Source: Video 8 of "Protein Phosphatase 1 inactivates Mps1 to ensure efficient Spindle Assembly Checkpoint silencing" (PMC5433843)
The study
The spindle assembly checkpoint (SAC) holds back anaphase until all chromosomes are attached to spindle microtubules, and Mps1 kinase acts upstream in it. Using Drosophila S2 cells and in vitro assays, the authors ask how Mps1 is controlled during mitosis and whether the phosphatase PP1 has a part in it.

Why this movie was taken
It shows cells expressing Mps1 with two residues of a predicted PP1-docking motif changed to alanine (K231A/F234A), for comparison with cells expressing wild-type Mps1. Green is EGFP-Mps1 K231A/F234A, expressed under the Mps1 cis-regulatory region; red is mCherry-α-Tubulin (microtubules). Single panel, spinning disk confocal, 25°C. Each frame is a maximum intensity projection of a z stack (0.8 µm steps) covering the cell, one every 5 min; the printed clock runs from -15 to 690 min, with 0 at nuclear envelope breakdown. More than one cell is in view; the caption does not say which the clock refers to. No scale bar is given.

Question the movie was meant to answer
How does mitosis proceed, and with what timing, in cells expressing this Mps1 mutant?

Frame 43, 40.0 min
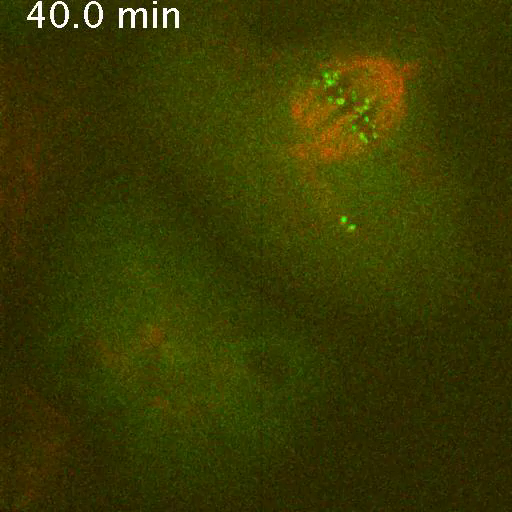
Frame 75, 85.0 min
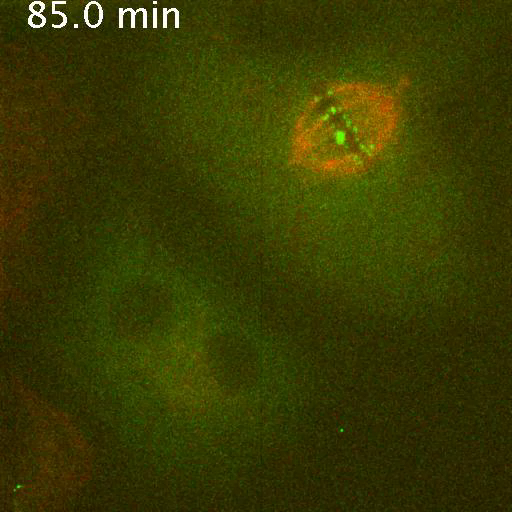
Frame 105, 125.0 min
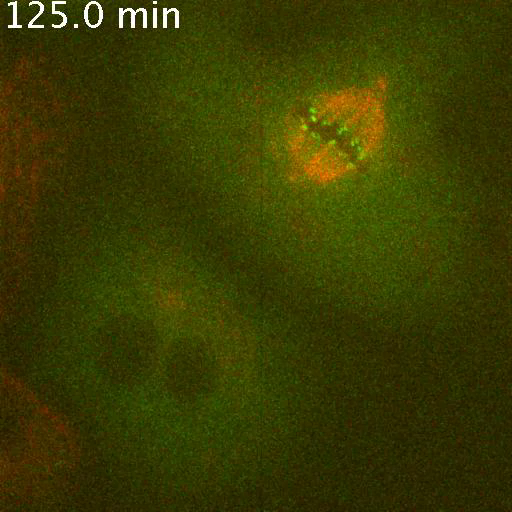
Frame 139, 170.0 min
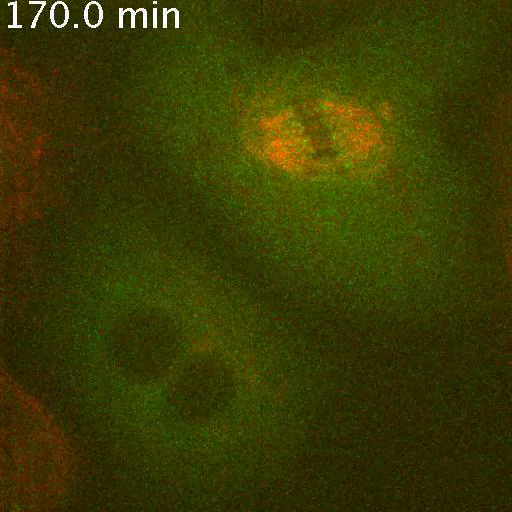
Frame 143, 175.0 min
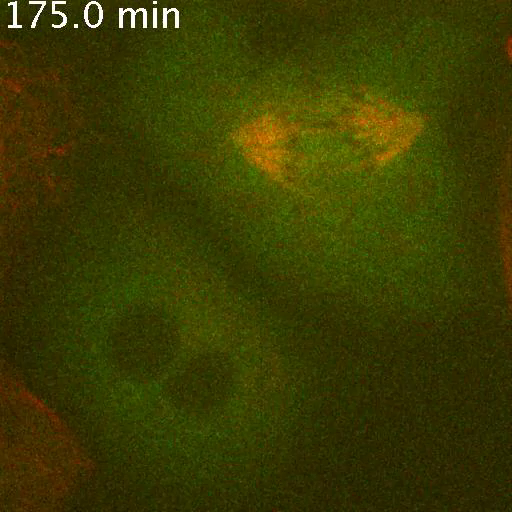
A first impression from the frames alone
Mutant Mps1 persists on an aligned plate, fades over about an hour, and anaphase follows only after it is nearly gone. Seen: after the last stray pair joins at about 50 min, Mps1 dots line both plate faces. They stay bright to about 100 min, fall to half by about 135 min, are near background by 165 min, and chromatin splits at 170-175 min. Established: kinetochore Mps1 sustains checkpoint signalling, and PP1 opposes it. Inference: losing the predicted PP1-docking motif slows Mps1 release or inactivation, so silencing is late but not blocked. The two timed companion wild-type cells reach anaphase at about 98-108 min after a shorter plate retention, so the difference is in duration and rests on one mutant cell.

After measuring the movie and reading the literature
Checkpoint kinase lingers, then fades before delayed chromosome separation
In one well-timed fly cell carrying a version of the checkpoint kinase Mps1 that docks poorly to the phosphatase PP1, Mps1 stayed on lined-up chromosomes for over an hour and then faded before the chromosomes parted; the paper already reports and measures this delay.

The test of cause cannot be run on these files: nobody inhibits Mps1 at metaphase here, and no movie shows Mps1 with Cyclin B. What follows is timing.

Before anaphase, a cell must switch off the checkpoint kinase Mps1. The first reader saw that, in a fly cell whose Mps1 docks poorly to PP1, Mps1 stays on an aligned plate, fades over about an hour, and anaphase follows.

That is real. All pairs are aligned by 50 min. The dots' summed signal is last above half its plate level at 125 min and a tenth at 155 min, and chromatin splits at 170-175 min. Cytoplasmic Mps1 rises meanwhile and spindle brightness holds, so bleaching and focus are not the cause. A second, dimmer mutant cell shows the same order.

The order is ordinary: the fade precedes anaphase in 5 of 5 cells, including 2 of 2 wild-type cells, and the authors plot it for wild type. Duration differs. Alignment to anaphase took about 122 min in one mutant cell and about 80 and 39 min in two wild-type cells. The plateau above half level was longest in the mutant in 12 of 12 analysis settings. Yet 122 min is inside the wild-type range of Figure 4B, so the case for a delay rests on the authors' group data, not on this cell.

Is release slowed? My results disagree. One measure made the final fall look normal (30 min against 28 and 24). A line fit, a threshold-free measure and 12 further settings made it equal or slower in the upper mutant cell. The second mutant cell fell fastest. I therefore dropped my claim of a normal-speed fade. At the molecular level exchange is faster, not slower, by photobleaching.

'Late but not blocked' and slow inactivation are supported by the paper: weaker PP1 binding, more T-loop phosphorylation and Mad1, BubR1 dependence, normal attachments. The mutant also delays exit without kinetochores, so kinetochore Mps1 is not the whole story.

The paper contains the finding: Figure 4A is this cell, Figure 4B the counts. What remains is small. Mutant Mps1 left kinetochores before anaphase in 3 of 3 cells, one of them within about 20 min after BubR1 loss. This suggests the docking motif is not required for loss, although some PP1 binding remains. Falling Cdk1 is a plausible, untested driver.

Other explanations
1. Kinetochore Mps1 loss itself gates anaphase: 20%. For: loss comes first in 5 of 5 cells (2 WT, 2 mutant, 1 BubR1-depleted mutant). Against: order is not cause; BubR1 removal advances both loss and anaphase; the mutant also delays exit in CENP-C-depleted cells, mean 52.7 against 27.0 min, so the cytosolic pool contributes (Figure 5D; those movies not opened).
2. The fade is a consequence of falling Cdk1/Cyclin B after silencing: 45%. For: Cyclin B falls fast from metaphase in S2 cells; human MPS1 needs CDK1 to load; mutant Mps1 is lost in about 20 min in 1 of 1 BubR1-depleted cell. Against: Cyclin B was not imaged with Mps1 in any movie; that cell never formed a full plate and has green debris.
3. Ordinary cell-to-cell variation or a late polar chromosome explains this cell: 30% for this cell. For: point (a) above, and only 3 timed cells. Against: the group difference.
4. Higher expression of the mutant: 7%. Against: EGFP-Mps1 bands look similar on the blot (by eye). Level per cell was not matched across movies.
5. Bleaching, focus, saturation: under 3%.
The rivals overlap and do not sum to 1.

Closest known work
PMC5433843 (source, opened): nearest; same cell, same delay, same mechanism. Left as new: only a live decay curve for the mutant, from one timed cell.
PMC6446832 (Hayward 2019, opened in passages): human MPS1 needs CDK1-CCNB1 to load on kinetochores, opposed by PP2A-B55. Same theme of Cdk1 control; different species and no PP1-docking mutant.
Jelluma 2010, PMC2958484 (not opened, not available; title only from a reference list): links Mps1 release to timely anaphase onset.
PMC4169584 (abstract only): checkpoint proteins, MPS1 included, leave kinetochores on attachment.

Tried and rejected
Rejected: 'longer plateau, then a fade of normal speed'. It rested on one measure (50% to 10%: 30 min in the mutant, 28 and 24 min in WT). Against it: a straight-line fit of the last 75 min is shallower in the mutant, -0.0108/min (bootstrap -0.0124 to -0.0098), than in WT Video 7, -0.0153 (-0.0187 to -0.0133), and Video 6, -0.0228 (-0.029 to -0.0157), with no overlap; the threshold-free measure gives 35 min against 21 and 24; sigmoid widths are 23.3 against 19.6 and 7.3 min; and across 12 settings the mutant fall was never faster than either WT cell, e.g. 75% to 10% in 54-60 min against 36 and 24-36. The opposite claim, that the mutant falls more slowly in general, also fails: the second mutant cell fell from 50% to 10% in 10 min.
Also rejected: bleaching, focus, saturation and repeated frames as the cause of the fade. The sigmoid fit for Video 9 failed, and its spot sums rise again after anaphase because of green debris, so I relied on the green view. Brightness was not compared between movies because display scaling differs. Movies 10-13 were not opened because they lack kinetochores; Figure 5 was viewed instead.

